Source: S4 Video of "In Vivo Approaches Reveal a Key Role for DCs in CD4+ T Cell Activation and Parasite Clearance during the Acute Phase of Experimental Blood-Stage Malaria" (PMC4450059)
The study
The authors use confocal microscopy in living, anaesthetised mice, with the spleen externalised, to study dendritic cells (DCs) during blood-stage malaria caused by Plasmodium chabaudi. They also deplete DCs and examine spleen cells by flow cytometry and tissue sections.

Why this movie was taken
It is a close-up from a larger movie (S2 Video) of the subcapsular red pulp of the spleen soon after infection. The mouse is C57BL/6 CD11c-YFP: YFP (green) marks CD11c-expressing cells, mainly DCs, though some macrophages can also carry it. Red is mCherry made by the parasites, marking infected red blood cells. The mouse received 100 million red cells carrying mature parasites intravenously; S2 Video starts 15 min later. Single panel. S2 Video was taken for 30 min at one frame per 17 s, over 28 µm depth in 4 µm steps; whether this close-up covers all of that time is not stated. White arrows were added by the authors to mark a place of interest. Scale bar 30 µm.

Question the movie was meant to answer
How do green cells and red infected blood cells behave relative to each other soon after infection?

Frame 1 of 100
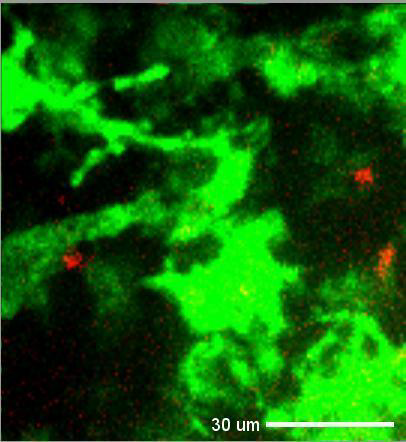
The splenic red pulp filters blood: red cells percolate through cords of reticular tissue and must squeeze through slits into venous sinuses, so stiff or parasite-laden cells tend to be held up beside phagocytes. CD11c-expressing cells, mainly DCs, sit in this bed, where they can sample blood-borne material and, in other infections, carry antigen to T cells. The experiment loads the blood with red cells carrying mature parasites and asks whether CD11c-YFP cells touch, hold or engulf them within the first hour or so.

At the start, the CD11c cells form a loose mesh. One extends a branched process tens of micrometres long toward a broad, spiky neighbour, which may be several overlapping cells; their fine projections greatly enlarge the surface facing the blood. The dark gaps probably hold unlabelled red cells, other leukocytes and stroma.

Infected cells are sparse. Three compact mCherry bodies of about 4–6 µm stand out: one lies against a dimmer CD11c process, and two lie in YFP-poor spaces. Tiny points of mCherry overlap the large central cell, perhaps ingested parasite material, but noise or overlap in depth could look the same. A single frame cannot separate capture from passing contact.

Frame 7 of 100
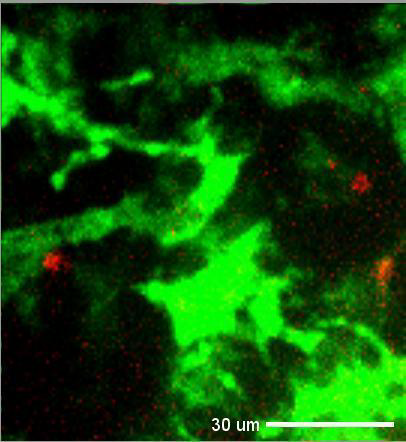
Over these six frames (about 1.7 min), the CD11c cells reshape their edges while largely keeping their places, as DCs probing their surroundings would. The large spiky cell narrows, and from about frame 4 a cleft deepens along one side, leaving a lobe that by frame 7 has a process pointing toward the neighbouring cluster. This favours overlapping cells sliding apart, though one cell reshaping or moving in depth could look similar. Actin-driven protrusion and retraction probably underlie it. The long branched process keeps its form, and the curved cell at its end sends up a short projection.

The three mCherry bodies stay with their neighbours, shifting together with the tissue. Free cells in flowing blood would be swept away, so these are probably retained, though not visibly engulfed. The large central cell carries two compact mCherry points about 11 µm apart that recur in every frame and move with it, so they are not noise. Parasite remnants from earlier uptake are plausible, although autofluorescent granules or material lying above or below could look the same. Fainter mCherry speckle recurs at the curved cell's lower end.

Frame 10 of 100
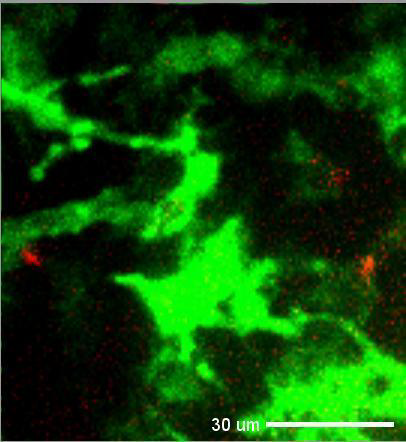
The curved CD11c cell may be wrapping part of itself around an object about the size of a red cell. Where faint mCherry speckle has been present from the start, its lower end now shows a clearer YFP-poor pocket roughly 4–5 µm across, which by frame 10 is bordered by YFP, with weak mCherry inside and at its edge. The mCherry there is about three to four times that of the same cell's brighter YFP body, so YFP bleed-through is unlikely. An actin-driven phagocytic cup or an internal vacuole holding parasite material would look like this, but so would a fold or a gap between processes, and weak signal does not prove that an infected cell is inside.

The central cell's lobe rejoins the main body by frame 10, leaving only a small gap. This weakens my idea of cells sliding apart and favours one flexible cell, or closely overlapping neighbours. Its side process now meets, or overlaps, a fine process from the neighbouring cluster.

The three mCherry bodies largely shift with the tissue, supporting retention. One fades and becomes diffuse, probably moving in depth, since no CD11c cell visibly engulfs it.

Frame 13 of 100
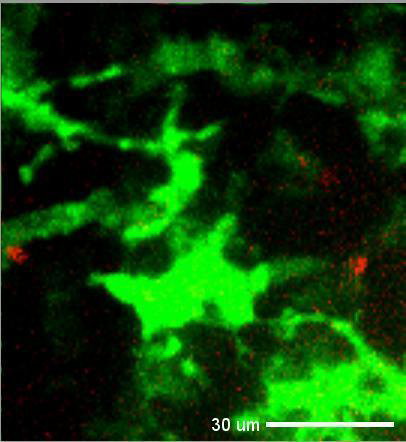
The CD11c cells are probing by extending some processes while withdrawing others. Where the long process meets the curved cell, an upright branch lengthens by about 6 µm in roughly 50 s, a pace consistent with actin-driven protrusion. A side branch seen at frame 9 is out of view at frame 10 and back at similar length from frame 11, so tilting in depth is part of what is seen. Meanwhile the central cell's side process retracts from the neighbouring cluster's fine process by frame 13, so that contact, if real, was brief. A dimmer extension on the same side reaches toward an mCherry body from frame 11 but stops several micrometres short in this view and shows no capture.

The curved cell's pocket opens on one side, leaving two arms around a dim interior with weak mCherry. This argues against a sealed vacuole; an open cup or a gap between processes fits better.

The faded mCherry body becomes compact again in frame 11 before dimming, supporting movement through focus over engulfment. The other two persist, still probably retained.

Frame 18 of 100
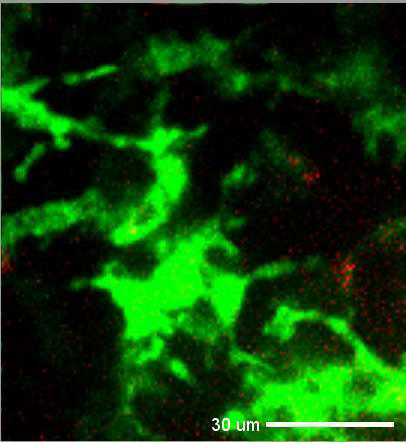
The central CD11c cell probes toward a nearby infected cell but does not visibly capture it. Its dim extension brightens in frame 14, as cytoplasm fills it or it moves into focus, and by frame 15 its tip lies roughly 3 µm from the mCherry body. It then thins and breaks up from view, so any contact would have to be outside the imaged plane. The body becomes elongated and diffuse by frame 18, which could reflect deformation, tilting or a focus change.

The cleft in the central cell reopens from frame 16, leaving its side lobe almost separate by frame 18. I leaned too far toward one flexible cell; closely overlapping neighbours are again as plausible. On its upper side, a blunt process gives way to a hook around a space of about 5 µm without clear mCherry, perhaps an uninfected red cell or a gap.

The curved cell's pocket is again bordered almost all round by YFP, with weak mCherry at its lower edge. Its reappearance suggests a lasting structure, but uptake remains unproven.

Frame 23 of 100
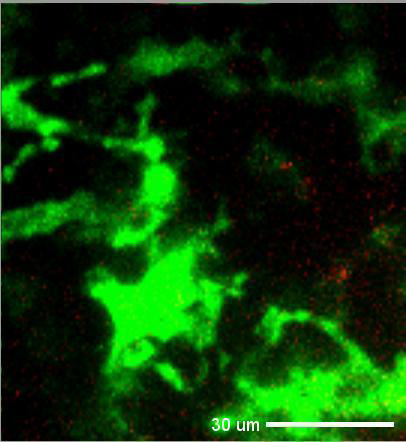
The central CD11c cell withdraws its probe from the nearby infected cell. The extension thins through frame 20, then shortens to a forked stub of about 6 µm by frame 23. The mCherry body stays behind, dimmer but in place, so this approach produced no visible capture. Actin turnover probably drives the withdrawal, although part of the process may have moved in depth.

On its opposite side, the same cell advances an arm from frame 20–21 and closes in on a small YFP fragment, which becomes a ring around a dim centre of 2–3 µm by frame 23. This could be a membrane ruffle, vesicle or small cup, with no clear mCherry cargo. The cleft mostly closes again, so cell number remains unresolved.

The curved cell gathers its body into a rounder mass above a narrow neck, while its pocket opens on one side. That fits a changing fold or cup better than a sealed compartment. Of the other two infected bodies, the one in the YFP-poor space fades with no visible engulfment, while the one below the dim process leaves the field around frame 20 as the tissue shifts sideways, so its loss is not uptake.

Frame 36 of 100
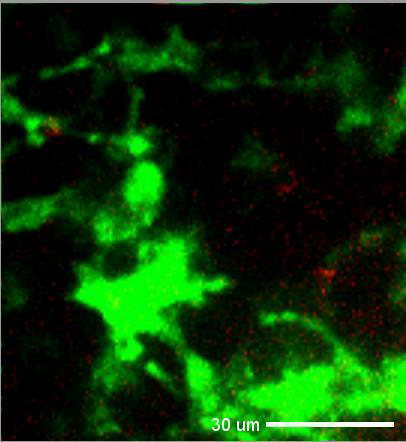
The central CD11c cell takes in its side lobe and sends a new arm toward the neighbouring CD11c cluster. The cleft is gone by frame 29, when a thin strand runs down from that flank. By frames 32–34 the strand is thick and bright, and by frame 36 a swelling about 6 µm wide sits beyond a dimmer neck, roughly 20 µm from the cell and beside the cluster. Cytoplasm probably flowed into an actin-built process, although a neighbouring cell moving into focus could contribute. The whole change takes under 4 min at 17 s per frame. The lobe's absorption again favours one flexible cell, and the small ring at its base keeps changing without clear mCherry cargo.

A compact mCherry body of about 4 µm appears at frame 36 against the long branched process, where none was visible at frame 34. An infected cell probably lodged or drifted into focus there; partial YFP overlap suggests contact, not yet uptake.

The infected body in the YFP-poor space sharpens again around frame 29 before becoming diffuse, so its earlier fading was not loss.

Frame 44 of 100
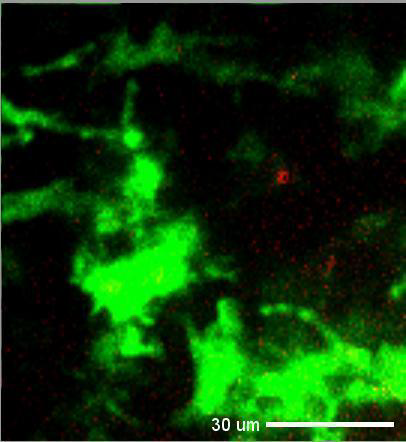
The swelling next to the central CD11c cell now behaves like a cell body in its own right. The strand joining them is still thick at frame 37, largely lost from view at frame 39, visible again as thin threads from frame 40, and withdrawn to a short spike on the swelling by frame 44. Meanwhile the swelling broadens to about 10 µm, merges with the cluster in this view and pushes up a blunt process. My reading of it as the central cell's arm now looks less likely: a second, overlapping DC may have moved off, trailing a thread, or a cluster cell may have come into focus.

The mCherry body on the long process is gone by frame 37, so "lodged" was too strong; it was a brief contact or a passage through focus. One body in a YFP-poor space sharpens into a small ring of about 3 µm, still present and not engulfed. The central cell still carries its two compact mCherry points, about 11–12 µm apart, which stand out more from frame 40. Equally bright YFP in the curved cell's body shows no such points, so simple bleed-through is unlikely; retained parasite material or autofluorescent granules fit better.

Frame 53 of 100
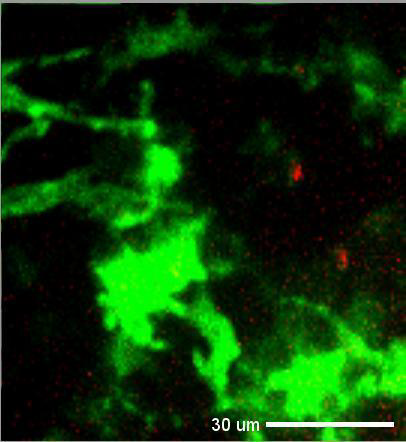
The cell beside the central CD11c cell separates from most of the cluster and reconnects with its former partner. A faint strand reappears between them at frame 47 and is a clear thin bridge about 10 µm long by frames 49–51. By frame 53 the neighbour has narrowed from a broad body into a curved, tapering cell whose upper end overlaps the central cell's process. Its independent shape strengthens the two-cell reading, although a continuous bridge could still mean one branched cell. Actin-driven elongation could produce this within about 2.5 min (at 17 s per frame), with tilting through focus contributing. Its new hook encloses no clear mCherry.

The small cup below the central cell fills in and joins the main body by frame 53, again without visible parasite cargo, so a ruffle or folding lobe fits best. The curved cell's pocket narrows toward an arm, but weak mCherry remains there, so its contents, whatever they are, have not clearly been lost.

Two infected cells persist in YFP-poor spaces, one sharpening again, with no visible capture. The central cell's two mCherry points dim unevenly but hold their places, as stored parasite material would; no uptake event was seen that put them there.

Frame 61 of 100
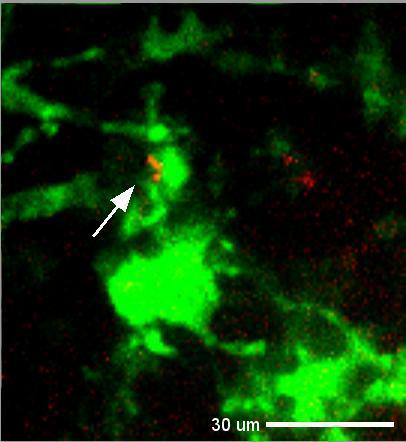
The curved CD11c cell makes the clearest contact with an infected cell so far. An mCherry body appears beside the long process by frame 56, where none was visible at frame 54, then travels about 12 µm in two frames (roughly 35 s at 17 s per frame) to the curved cell's flank. It stays there through frame 61, stretched along the YFP surface, with about 80–90% of its area overlapping YFP at frames 59–61. The DC hardly moves, so slow blood percolation probably delivered the infected cell, and adhesion or a tight passage then held it. By contrast, another mCherry body appears only at frame 57, as expected of a passing cell. The overlap suggests binding or early uptake, but no cup closes around it.

The tapering neighbour is drawn into the central cell by frame 60, leaving a rounder mass with a thin side process at frame 61. One cell retracting an arm or two cells overlapping remain possible. One retained infected body fades from view after frame 58. The other dims and becomes ragged beside a small second spot about 6 µm away, over a dim CD11c patch; a similar spot was there in frames 3–7, so a separate companion fits better than one cell breaking up.

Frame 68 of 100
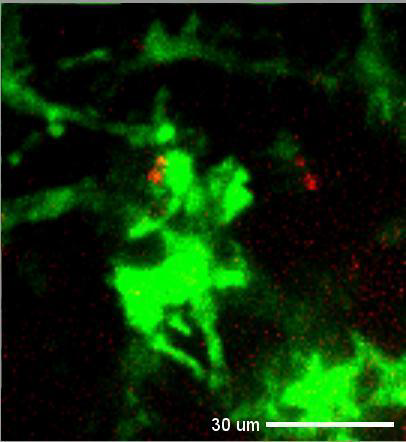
The infected cell at the curved CD11c cell's flank seems tethered rather than swallowed. It gathers into a clump and stands slightly off the YFP surface at frames 63–65, then splits into two lobes and lies against the flank again by frame 68. Staying within a few micrometres for about 2 min (at 17 s per frame) supports retention by adhesion or a tight passage. The brief separation weakens my suggestion of early uptake.

The central cell reaches out again. A thread at frame 62 becomes a straight process of about 25 µm, reaching the neighbouring cluster by frame 65. By frame 67 it has drawn back, and a second process grows beside it until their tips nearly meet. Actin-driven probing probably explains this; the space they frame holds no clear mCherry.

YFP fragments beside the curved cell build into a bright body about 10 µm long, probably another CD11c cell or process entering focus. The other infected body stays compact with its smaller companion spot about 6 µm away, both uncaptured.

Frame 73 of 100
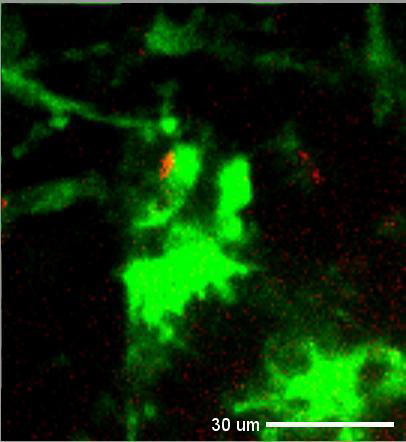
The central CD11c cell withdraws its two probes and becomes compact. Both are intact at frame 68, but one breaks into pieces from frame 69 and both are reduced to stubs by frame 71, within about 50 s (at 17 s per frame). Actin-driven retraction probably explains this, though the breakup suggests part of the loss is tilting out of focus. No mCherry cargo comes back with them.

The bright body beside the curved cell now separates clearly from it, supporting a distinct CD11c cell. It extends a tail that meets or overlaps the central cell by frame 70, loses it from view at frame 71, then forms a blunt foot by frame 73.

The infected cell stands slightly off the curved cell's flank at frames 69–70, then presses back as a compact, elongated body with more YFP overlap, about two thirds of its area by frame 73. About 4 min beside this cell strengthens retention, but no cup is visible. Weak mCherry still marks the pocket at the curved cell's lower end, above that in its brighter YFP body, so small parasite fragments or autofluorescence fit better than bleed-through.

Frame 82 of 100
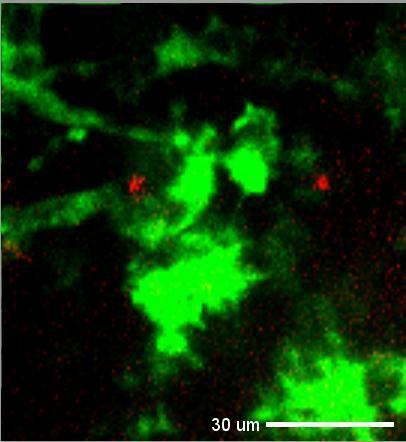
The curved CD11c cell loses contact with its infected cell without engulfing it. At frame 75 the mCherry body is still pressed along the flank; it then becomes ragged and holds on by one edge through frame 79, stands about 5 µm clear at frame 81, and is compact and farther off by frame 82. After roughly 6 min (at 17 s per frame), this supports reversible adhesion or a passage opening. Loss of YFP overlap argues against my earlier reading of early uptake, though the DC could have nibbled off fragments too small to see. A blunt lobe grows from that flank but does not reach the departing cell.

The neighbouring CD11c cell shifts away from the central cell. Its foot disappears, contact or overlap returns at frame 77, and a thin stalk at frame 81 is gone by frame 82. By then it carries an actin-built hook, probably, around a dim space without clear mCherry.

The other infected body stays in place, while its smaller companion fades from view after about frame 76. As the tissue shifts back, weak mCherry reappears at the field's edge below the dim CD11c process, near where an infected body left around frame 20, so that one too was probably retained.

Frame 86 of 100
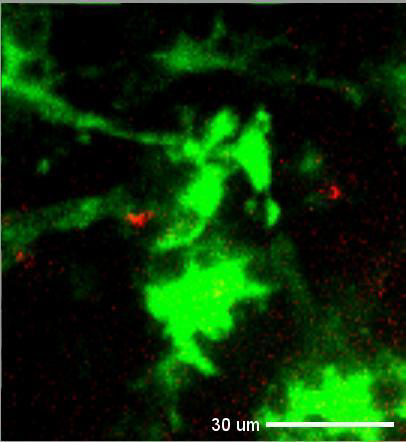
The infected cell that had left the curved CD11c cell is caught again nearby, so "reversible" describes this contact better than "lost". Mostly between frames 83 and 84 (about 17 s), the mCherry body slides several micrometres into the gap between the curved cell's lower end and the tip of a dim CD11c process. There it flattens into an angular shape. Overlap with dim YFP is strongest at frames 84–85 and weaker at frame 86, so it probably squeezes against or between processes, with no cup visible. Faint mCherry speckle persists inside the curved cell's lower pocket, about three times that of its brighter YFP body, so small parasite fragments or autofluorescence are likelier than bleed-through. The central cell's two mCherry points are distinct again and still move with it.

The neighbouring CD11c cell drops its hook by frame 83, without visible cargo, and elongates. A bridge to the curved cell appears faintly at frame 84 and is clear by frame 85, while a thin tail below it ends in a bead by frame 86. The curved cell's upper process swells into a club, and the central cell's lower lobe extends into a pointed foot, probably through actin-driven protrusion.

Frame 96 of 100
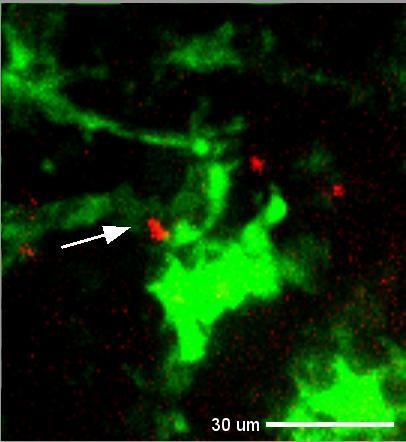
The neighbouring CD11c cell pours itself along its own tail into the central cell's side. The tail reaches the central cell by frame 89, stretches into a continuous band by frame 91 as the upper body thins, and by frame 94 its rear has let go of the curved cell. A shift of its visible bulk by roughly 17 µm within about 1.5 min (at 17 s per frame) suggests actin-driven forward flow with rear contraction, and supports two cells that meet and part, although overlap in depth could look like joining. The curved cell loses its upper club, and the speckle in its pocket becomes unclear by frame 96.

The infected cell indicated by the authors' arrow stays beside the curved cell. It is drawn out to a strip at frame 89, stays elongated through frame 95, then gathers against the lower end, overlapping YFP at one edge. It is probably tethered and deformed by flow or tight spaces, still without a cup. Another infected cell, probably one throughout, moves about 35 µm toward the vacated space, nearly pausing at frames 91–93, as percolating blood could carry it.

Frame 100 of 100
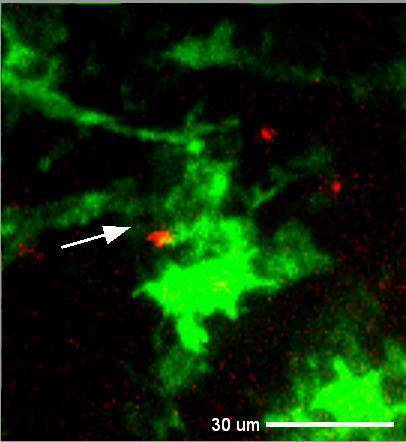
The curved CD11c cell and its arrowed infected cell come back into direct contact. Between frames 96 and 100 the mCherry body shortens from a slanted clump to a compact form, and YFP overlap spreads from one edge to a little under half of it, with a small YFP-overlapping prong at frame 99. That fits renewed adhesion or early uptake, but this cell overlapped YFP more fully at frames 59–62 and 73–75 and then came free, so overlap alone does not show uptake. A DC process lying above or below it would look the same, and no closed cup is seen. If this is one infected cell throughout, it has stayed at or near this DC for about 12 min (at 17 s per frame).

The neighbouring CD11c cell's upper knob narrows at its neck and is gone by frame 99, as a broad lobe rises from the shared mass and meets the curved cell. The knob was probably retracted, with cytoplasm flowing into the lobe, which by frame 100 arches around a space without clear mCherry. The drifting infected cell turns back about 7 µm along its incoming path from frame 97, uncaptured, so it was not simply carried one way; flow here may be fluctuating or reversing.

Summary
The splenic red pulp percolates blood slowly past phagocytes, giving CD11c-YFP cells repeated chances to meet infected red cells. Over 28 min, the central and curved CD11c cells largely hold their places while extending and withdrawing processes within a minute or two, probably by actin turnover. The central cell extends a process toward an infected cell around frames 11–18 and withdraws by frame 23 (about 6 min) without visible capture. A neighbouring CD11c cell, or a lobe of the same cell, parts and rejoins repeatedly, shifting its visible bulk about 17 µm in frames 89–94.

Around frame 56 (about 16 min), an infected cell reaches the curved cell. It lies along its flank with up to about 85% of its area overlapping YFP (frames 59–61), comes slightly off, presses back (frames 73–75), stands clear at frames 81–83, is held again nearby from frame 84, and touches the curved cell again at frames 96–100 with just under half its area overlapping. This is probably one infected cell, held for about 12 min by adhesion or tight passages. Complete engulfment is not visible.

Two compact mCherry points stay in the central cell, and weak mCherry in the curved cell's lower pocket, from the first frames; these are plausible remnants of earlier uptake.

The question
The movie answers partly. CD11c cells probe actively and can keep prolonged, interrupted contact with an infected cell soon after infection: frames 56–75 show arrival and holding, 79–83 separation, 84–95 retention nearby, and 96–100 renewed contact beside the authors' arrow. Other encounters are brief or fail: the probe of frames 11–23 captures nothing, and another infected cell approaches in frames 88–96, then turns back about 7 µm. Probing itself is not a response to parasites: in the study's recording of an uninfected spleen, CD11c cells change outline at a similar rate. Large overlap at frames 59–62 came undone, so the smaller final overlap does not show uptake, and a process above or below would look the same if, as in the parent movie, depth is projected. In the study's later-infection close-up, an engulfed cell ends as a round body ringed by YFP; nothing here reaches that stage. Few encounters are visible, so frequency cannot be judged. Distances follow this close-up's scale bar; the parent movie's bar would make them about a third smaller.

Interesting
1. One infected body stays in a YFP-poor space in frames 1, 18, 53, 73 and 100. A second, below the dim CD11c process, leaves the field around frame 20 and is probably the one seen there again late in the movie. Unlabelled macrophages, stroma or narrow slits may hold them; in another rodent malaria, red pulp macrophages are needed to clear infected red cells (PMC12310687). I am fairly sure of retention for the first, less for the second. Labelling F4/80 macrophages, stroma and blood flow, with uninfected red cells as controls, would test this.

2. The central cell's two mCherry points keep their places, about 10–13 µm apart, through most of the movie while the cell reshapes around them, and the curved cell's pocket holds more mCherry than its own brighter YFP body (clearest at frames 1–18 and 83–88). Bleed-through is therefore unlikely. Ingested parasite remnants fit best, but autofluorescent granules or overlap in depth remain possible. My confidence is moderate. Finer depth sampling, a lysosome label, and infection with unlabelled parasites would separate these.

3. The neighbouring CD11c cell forms and breaks bridges (frames 49–53, 85–96). These could let DCs exchange material or membrane, or simply be overlap in depth. I am moderately sure of contact, unsure of exchange. Mosaic two-colour DCs would show cell boundaries and any transfer.

